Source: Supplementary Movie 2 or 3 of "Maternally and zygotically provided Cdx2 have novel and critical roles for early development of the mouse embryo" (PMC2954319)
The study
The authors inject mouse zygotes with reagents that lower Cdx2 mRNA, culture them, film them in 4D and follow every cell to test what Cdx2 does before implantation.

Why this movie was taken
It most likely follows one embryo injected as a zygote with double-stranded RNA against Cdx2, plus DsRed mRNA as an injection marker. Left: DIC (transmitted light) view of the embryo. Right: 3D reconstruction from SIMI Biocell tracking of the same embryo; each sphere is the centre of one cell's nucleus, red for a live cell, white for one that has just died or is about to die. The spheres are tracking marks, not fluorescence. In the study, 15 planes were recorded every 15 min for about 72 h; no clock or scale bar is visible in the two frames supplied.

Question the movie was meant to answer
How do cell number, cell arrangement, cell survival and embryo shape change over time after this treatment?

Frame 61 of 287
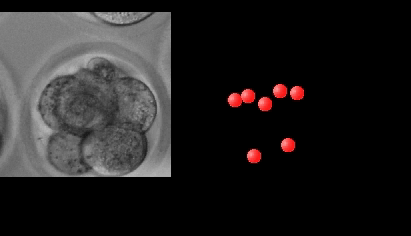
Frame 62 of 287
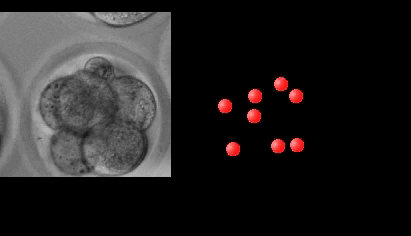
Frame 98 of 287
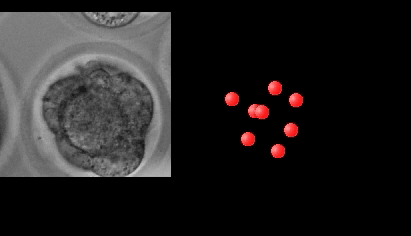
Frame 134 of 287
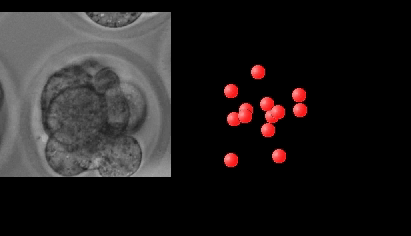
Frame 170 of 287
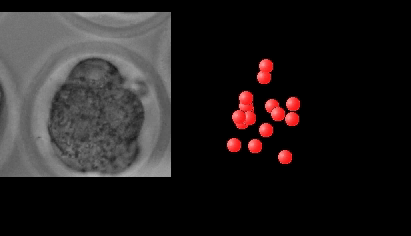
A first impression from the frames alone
Each successive cell cycle is long, and the fifth round stalls before any cell is flagged as dying. Seen, at 15 min per frame: the four-cell stage lasts at least 13 h, the eight-cell stage about 14 h, and about 17 h separate the start of the fourth and fifth rounds. The count then stays near 21-22 between frames 206 and 221, with every cell scored alive. Inference: the shortage of cells begins as slow or arrested cycling and not as death, which would put proliferation upstream of cell loss. Overlapping marks and culture conditions limit confidence.

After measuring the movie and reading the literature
Embryo's cells divide late before any die
In this mouse embryo, probably lacking the protein Cdx2, the fifth round of cell division is late and spread out before the first dying cell is marked; the paper already plots and states the long cycles, the claimed halt is a slow uneven rise, and the cells that die are mostly not the ones that divided slowest.

Two tests the claim needs could not be run: no control movie is supplied, and per-cell cycle lengths need the original 3D data. What follows is timing of whole rounds in one embryo.

Control embryos in this study take about 11-14 hours per cycle between the 4- and 32-cell stages. The reader saw this embryo, probably depleted of Cdx2, run slow and then stall at 21-22 cells before any cell was scored as dying. I counted the tracking marks with a fit that peels overlaps, exact up to 8 cells and 0-2 short at 16.

The order is real. Marks go from 4 to 8 at frames 56-62, from 8 to 16 at 118-158, and start the fifth round at about 193; the first white mark is at 245. At 15 min per frame the fifth cycle, first division to first division, is about 19 h against a control of about 11 h. The fourth is only mildly long and the truncated third shows no excess.

The stall is overstated. Counts rise from about 20 at frame 206 to 22 at 221 and 24 by about 240. The published 3D tree of this embryo shows the same slow, uneven round, so overlap is not the reason.

Three of four other depleted movies also hold a long plateau before the first white mark; the rescue movie does not. One caution: in mmc6 three marks disappear unflagged, so white marks do not catch every loss.

All this is in the source paper. Its abstract, Results and Fig. 2B report the longer cycles, with the fifth 'particularly increased prior to developmental arrest' in this group. A later knockout study found about half the normal cell number and early death.

The causal step is untested, and the counts lean against it. In the three printed trees of embryos passing 16 cells, only about 1 of 11 dying branches is a cell that failed its fifth division; the rest are daughters of cells that divided. Four of nine such embryos lost no cell. On the other side, Fig. 3B shows cells dying after long arrest. Slowing and death may be parallel effects.

One pattern I did not find discussed: here the delay sits in two of four 4-cell lineages. With sister pairs kept together it is not significant (p = 0.08), and Fig. 2E does not show it. It is a weak lead that the original lineages of all 18 embryos could settle.

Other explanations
1. Overlap hides a normal fifth round. For: undercount of 0-2 at 16 cells. Against: the 3D tree shows the late divisions and agrees with my counts within 1-2. About 0.03.
2. Culture or light damage slows every embryo. For: late collapse, camera repositioned at 246, no control movie to check. Against: authors report 0% arrest and normal cycle length in filmed DsRed controls; rescue movie passes its fifth round sharply. About 0.1 as main cause.
3. Death before the white flags. For: flags last 1-4 frames, and mmc6 loses three marks unflagged. Against: the 16-to-14 dip at 172-184 in this movie recovers, and no dashed branch in the tree ends before about frame 245 by eye. About 0.07.
4. Off-target RNAi. Against: siRNA, morpholino, mRNA rescue and fewer cells in the maternal-zygotic knockout. About 0.05.
Not mutually exclusive.

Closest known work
PMC2954319 (source, opened in passages): same embryo, same measure, same conclusion. Left over: the reader's causal order, which it does not claim in the passages I read.
PMC4319684 (opened in passages), nearest independent paper: maternal-zygotic Cdx2 knockout. Same: fewer cells (29.0 against 60.5 in controls at E3.75) and death from the morula stage. Differs: genetic loss; no cycle lengths in those passages.
PMC8563712, PMC5557898, PMC10591181 (abstracts only, not opened): sister blastomeres differ in potency; leads only.
Left as new: nothing about long cycles; only the untested clonal pattern below.

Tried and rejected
Connected-component counting failed because spheres merge. The strict single-scale fit undercounted; multi-scale did not help crowded frames. The first white-mark search was polluted by bright DIC in mmc4, mmc5 and mmc6 and was redone on the tracking panel alone. Absolute times in mmc5 were not used: its counts against Fig. 2H times suggest frames more than 15 min apart; as a ratio its fifth cycle is about 34 frames to a fourth of about 36, against about 75 to 62 here. Some plotted pictures were cropped too far right, so counts were checked on full sheets. Rejected after checking: that dying cells are the arrested ones, and that the clonal delay is general.

